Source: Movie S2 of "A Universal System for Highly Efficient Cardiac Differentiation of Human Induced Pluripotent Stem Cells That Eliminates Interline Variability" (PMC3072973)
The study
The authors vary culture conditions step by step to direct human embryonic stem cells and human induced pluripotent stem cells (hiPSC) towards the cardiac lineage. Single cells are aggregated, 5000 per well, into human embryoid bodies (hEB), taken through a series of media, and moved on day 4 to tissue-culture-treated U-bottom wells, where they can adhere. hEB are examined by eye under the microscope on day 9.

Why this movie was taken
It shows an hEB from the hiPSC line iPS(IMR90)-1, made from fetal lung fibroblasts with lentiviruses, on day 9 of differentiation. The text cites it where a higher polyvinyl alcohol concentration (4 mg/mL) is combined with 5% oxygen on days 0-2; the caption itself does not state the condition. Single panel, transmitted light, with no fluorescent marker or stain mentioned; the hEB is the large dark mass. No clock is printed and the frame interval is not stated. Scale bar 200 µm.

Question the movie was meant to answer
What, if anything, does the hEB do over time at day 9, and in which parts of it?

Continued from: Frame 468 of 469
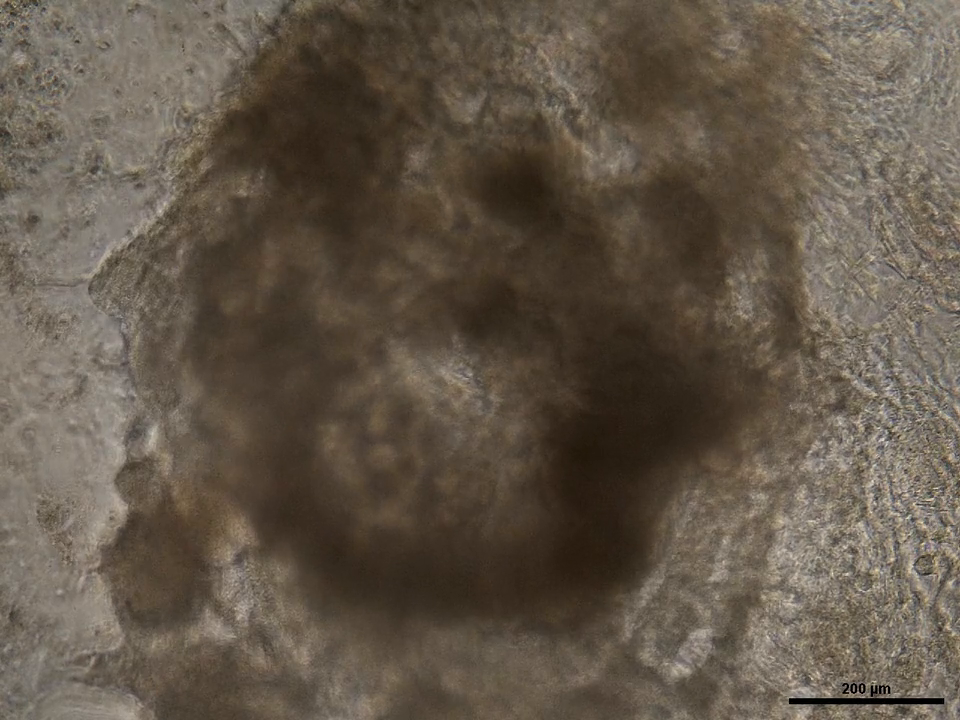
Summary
This human embryoid body contains tissue that contracts repeatedly, probably cardiomyocytes triggered by spontaneously firing cells and coupled through gap junctions. Each probable calcium rise lets cross-bridges shorten sarcomeres; calcium reuptake and elastic recoil then restore the tissue. It starts drawn in, relaxes by about frame 5, and pulls in again near 21 and 42–44. Frames 58–74 then repeat one picture, and a half-released state at 75 is probably the end of a beat that was not recorded. From 83 to 460 there are 18 full contractions at 19–24-frame intervals, on average 22. The drawn-in phase lasts about 6–8 frames and rest about 12–18. Being shorter and faster to begin, the drawn-in phase is probably the active one. The small bud travels 16–18 µm in every full beat and rests in the same place from 12 to 454, so there is no visible fatigue, growth or detachment. The clock is missing, so beats per minute are unknown.

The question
The embryoid body beats, and the movie answers this clearly. Frames 1, 109 and 329 show the drawn-in state and 468 the nearly relaxed one. The answer on location is partial. Contraction pulls much of the border toward a nearly still dense interior: about 23 µm at the tip of the lobed flank, 25 µm in its thin margin, 17 µm at the bud, and about 10 µm in the folds beside the dense lower mass and in part of the opposite flank. The large lobe's outer contact moves about 4 µm and the distant aligned sheet hardly at all. Tissue area shrinks most just inside the lobed flank and near the folds, by roughly 5–8% in projection, which suggests shortening there. Moving parts need not generate force, so the contractile cells themselves remain unseen. Cardiomyocyte identity is well supported by the rhythm but unproven, and one body cannot show any effect of polyvinyl alcohol or oxygen.

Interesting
1. The apparent gap between contractions near 44 and 83 is probably a recording fault, not a skipped beat. Seventeen frames hold one picture, and at 75 the folds are nearly relaxed while the flank is half in, the pattern of release. Confidence is high that the picture froze, moderate that it hid a beat. Timestamped video would decide.

2. The folds beside the dense mass move before the bud in 12 of 20 contractions, together with it in the other eight, and never after it; they also relax first in all 20. The lead is about two frames, close to the resolution. Excitation may start nearer the folds and reach the lobed flank later, much as calcium rises first on one side in the H9 body mapped in the same study. Confidence is high in the order, moderate in conduction as the cause, because slack or tilting tissue could contribute. Fast calcium imaging, then troponin staining of sections, would locate the motor.

3. Release has two stages: the flank recovers most of its displacement within two to four frames, then creeps the last few micrometres over about ten. Slow viscoelastic recoil or residual cross-bridge tension could cause this. Confidence is high in the shape, low in the cause. Tracking motion with calcium before and after blebbistatin would help separate them.

